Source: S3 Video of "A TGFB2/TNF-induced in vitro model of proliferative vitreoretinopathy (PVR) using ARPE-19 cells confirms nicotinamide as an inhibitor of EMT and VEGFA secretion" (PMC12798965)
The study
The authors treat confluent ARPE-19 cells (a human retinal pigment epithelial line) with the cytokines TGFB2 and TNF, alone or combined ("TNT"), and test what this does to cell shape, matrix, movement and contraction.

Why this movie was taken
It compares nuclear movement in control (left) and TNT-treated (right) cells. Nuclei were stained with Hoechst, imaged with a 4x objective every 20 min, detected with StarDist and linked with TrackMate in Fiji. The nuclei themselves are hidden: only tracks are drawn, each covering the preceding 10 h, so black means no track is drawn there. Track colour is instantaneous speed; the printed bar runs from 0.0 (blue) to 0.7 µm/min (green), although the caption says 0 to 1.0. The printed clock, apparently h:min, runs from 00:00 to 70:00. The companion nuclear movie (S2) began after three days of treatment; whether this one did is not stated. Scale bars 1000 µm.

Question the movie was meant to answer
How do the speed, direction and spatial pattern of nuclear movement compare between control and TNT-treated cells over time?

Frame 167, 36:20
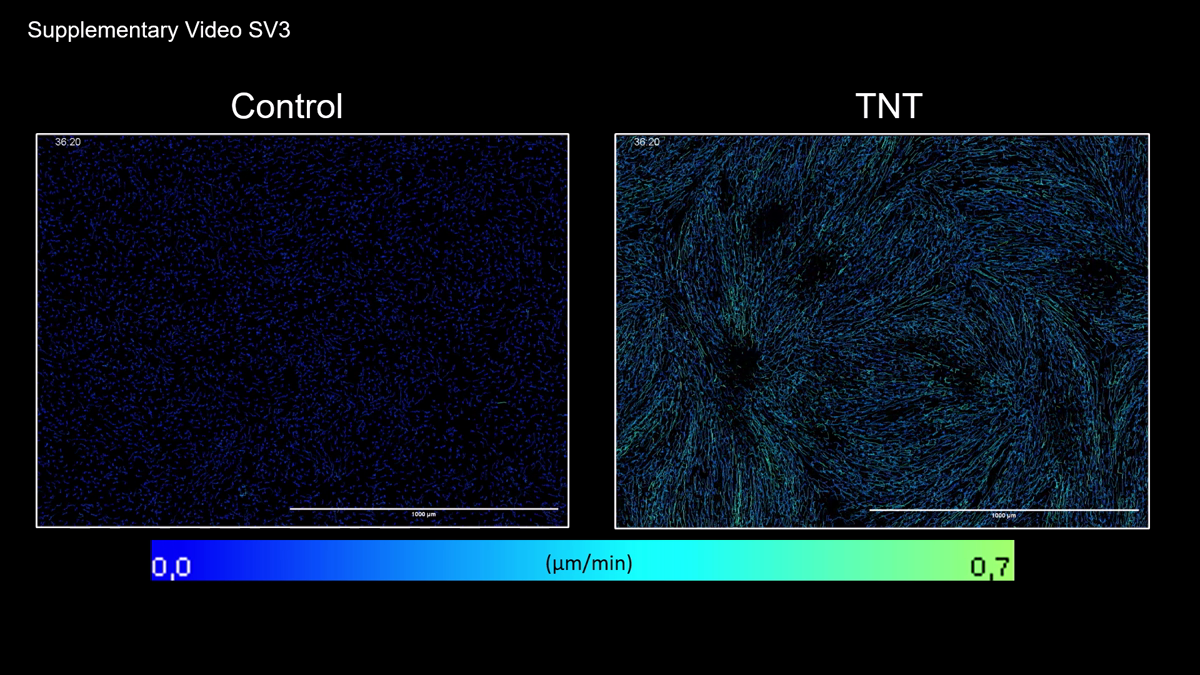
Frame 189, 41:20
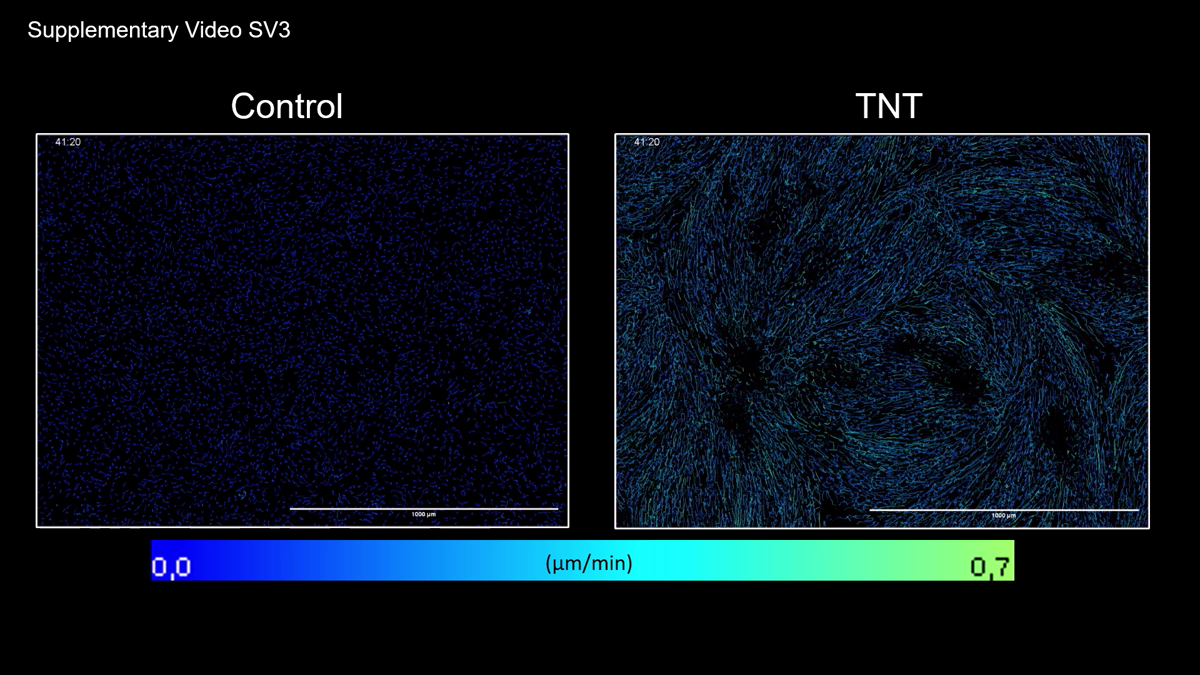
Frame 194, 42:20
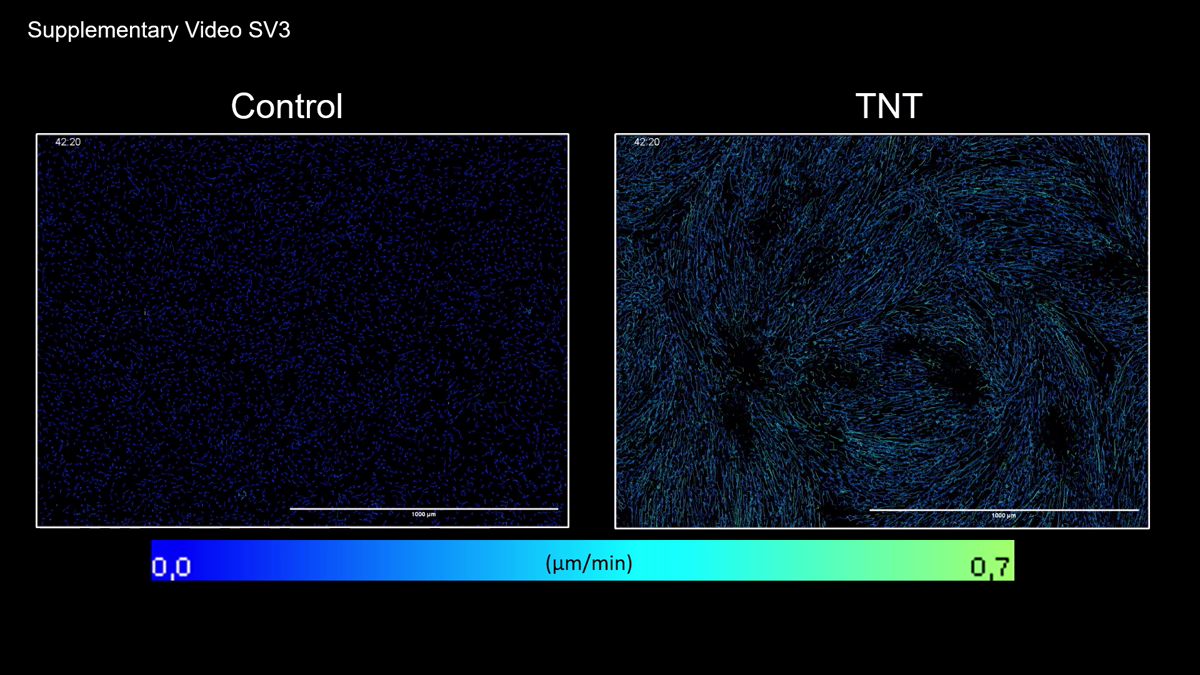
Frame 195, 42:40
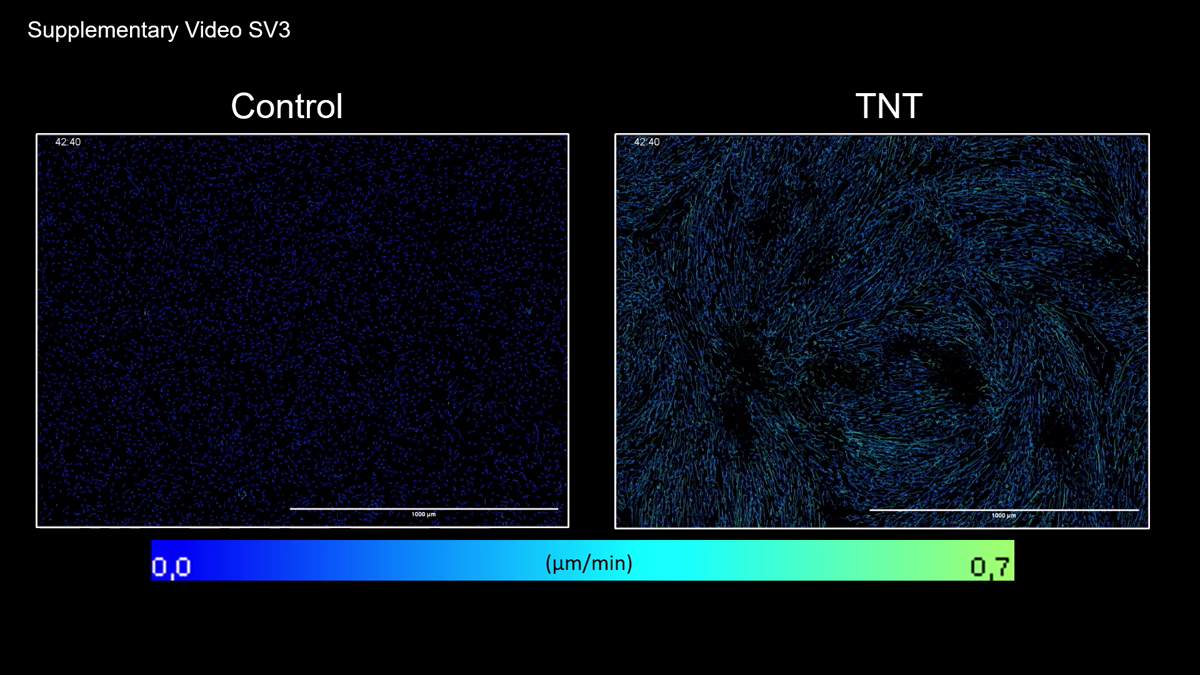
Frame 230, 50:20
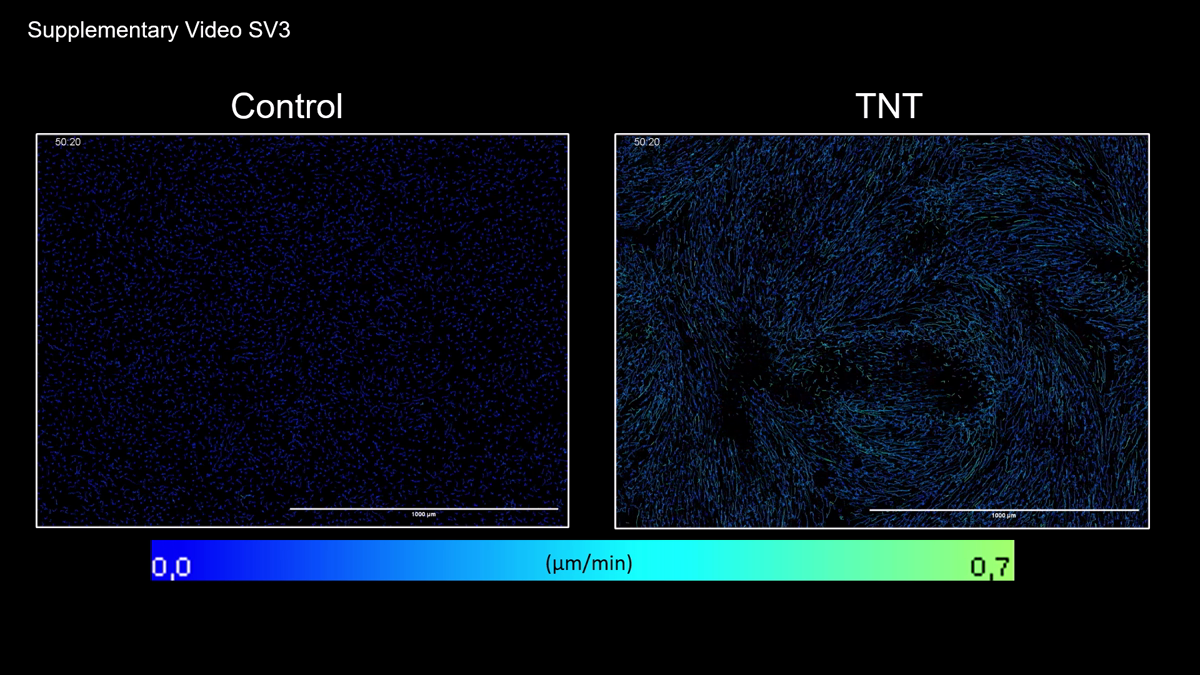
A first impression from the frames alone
The pile at the left node forms, then disperses while the central pile grows, as if aggregates compete. Seen: a track-free patch with radial paths around it opens at the left node by 34-36 h and joins the band to the centre by 50 h. Paths then cross it again while the central pile persists. From the companion movie as recorded in the notes: nuclei at the node really thin out, movement there turns outward, and net drift toward the centre reaches about 0.05-0.06 µm/min. Inference: aggregates may coarsen, the larger or more contractile one drawing cells from the smaller. That would make early clusters reversible, which matters for scar formation. Alternatives are independent dispersal, detachment, or the whole node region being pulled passively.

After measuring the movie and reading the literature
Early cell pile spreads out beside growing neighbour
In one field of a dish model of retinal scarring, one early pile of cells formed and then thinned over about a day while a larger pile 0.5 mm away tightened, and most of its cells did not appear to join the larger pile.

The causal tests, relaxing the central pile or following labelled node cells, cannot be run on these movies, and there is one node pile in one field. What follows is description plus inference.

When retinal pigment epithelial cells are pushed towards scarring with TGFB2 and TNF, they stream together and pile up. The first reader saw a pile at the left node appear, join a band to the centre, then disperse while the central pile grew, and proposed competition.

The observation holds. S2 shows the nuclei of the same field, 211 images over 70 h. The track-free node patch is nucleus-dense there. Node intensity rises to 1.85 times the panel mean at 40 h and returns to 1.00 by 68 h, while the centre rises from 1.18 (36 h) to 3.10. Node flow turns from converging (-0.023±0.009 per hour, 28-36 h) to spreading (+0.039±0.005, 48-56 h), enough to explain the thinning without detachment. A lower arm survives as a separate ridge.

Competition predicts that node cells reach the central pile. With optical flow validated on a known warp, 13 of 429 node points do so by 65 h at the default pile edge; chained nuclear tracks give 4%. Backtracked, at most 2% of the late pile comes from within 50 px of the node. The figure is not fixed: across start times, radii and pile edges it runs from 0 to 24%, and the node's right fringe enters at 29%. So minority transfer is possible; wholesale transfer is not supported. Rightward drift preceded the central pile's contraction and fell as it grew, cells on the far side moved away, and one top-right pile at similar distance stayed dense.

What changed at the node was its inflow. It was a saddle, fed along one axis and stretched along the other. Between 28-36 and 40-48 h the inflow vanished (-0.048 to +0.005 per hour) while the stretch did not increase; it did rise later, at 48-56 h, as the central pile contracted fastest, which counts for some pull. My preferred reading, at about 55%, is a meeting point of streams that loosened when they stopped. That cause is untested.

The paper plots the outcome without discussing it: Fig 2B marks the left pile at 48 h and not at 72 h, and S3 Fig shows the nuclei. Fig 5A and S5 Fig show other aggregates too coarsely to measure. RPE piles and contractile nodules are known. There is no independent repeat; S4 is suggestive by eye only.

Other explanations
A. Coarsening/competition, central pile drawing in the node (about 20%). FOR: rightward drift throughout; a dense bridge at 50 h; 29% of tracers from the node's right fringe enter; up to 24% with a loose pile edge; x stretch 0.033±0.003/h at 48-56 h when the central pile converges at -0.060/h. AGAINST: at the default edge 3% enter, and 0-12% across starts and radii; drift precedes the pile and falls as it grows; one top-right pile at similar distance stays dense (1.08 at 32 h, 1.87 at 56 h, 1.62 at 68 h), a comparison of one pile with one, and its own divergence also turns slightly positive after 56 h (+0.010±0.004/h).
B. Passive dragging of the region (about 15%). FOR: drift. AGAINST: cells left of the node (x=60-100) move left from 38 h on, 0.01-0.055 um/min; lower arm moves down. A pull on the right part alone remains allowed and may act with the best explanation.
C. Detachment or death (about 5%). AGAINST: in-plane spreading suffices; node nuclear counts stay 11-14 per 10^4 um2, though counts are unreliable in piles.
D. Tracking or display artefact (<5%). The patch is a detection gap, but Hoechst intensity shows pile and thinning independently.

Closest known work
Nearest: the source PMC12798965 (opened), same field, pile shown at 48 h and gone at 72 h. Left as new: measured density course, reversal of flow, and calculated cell fate; no new mechanism shown.
PMC5515442 (opened, passages): ARPE-19 with TNF-alpha + TGF-beta2 form piled aggregates in 48-72 h; same system; no fate of single piles in the passages read.
PMC7675981 (opened, passages): mesothelioma nodules arise by myosin-driven multicellular contractility, contractile nodes joined by strands; myosin inhibitors disperse nodules. Same kind of clustering; dispersal there is drug-induced, here without drug.
PMC10019763 and PMC10372565 (abstracts only): contractile active-nematic myoblast sheets with multilayering; fibroblast density near imposed defects. Related frameworks.
6 searches found no paper on RPE piles dispersing beside a growing one; a limited search.

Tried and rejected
Single-nucleus fate: 14 of 66 tracks last 5 h, 2 last 10 h, 0 last 15 h. Nuclear counts as pile measure: centre count falls while intensity triples. The 50 h central footprint shows 8-11% node origin, but its mask reaches x=162 and so includes part of the node. Sensitivity of transfer to start, radius and edge: 0-24%, which weakens a flat "3%". S4 density autocorrelation falls faster in TNT than NAM (0.55 v 0.75 at lag 10) but does not identify pile dispersal.

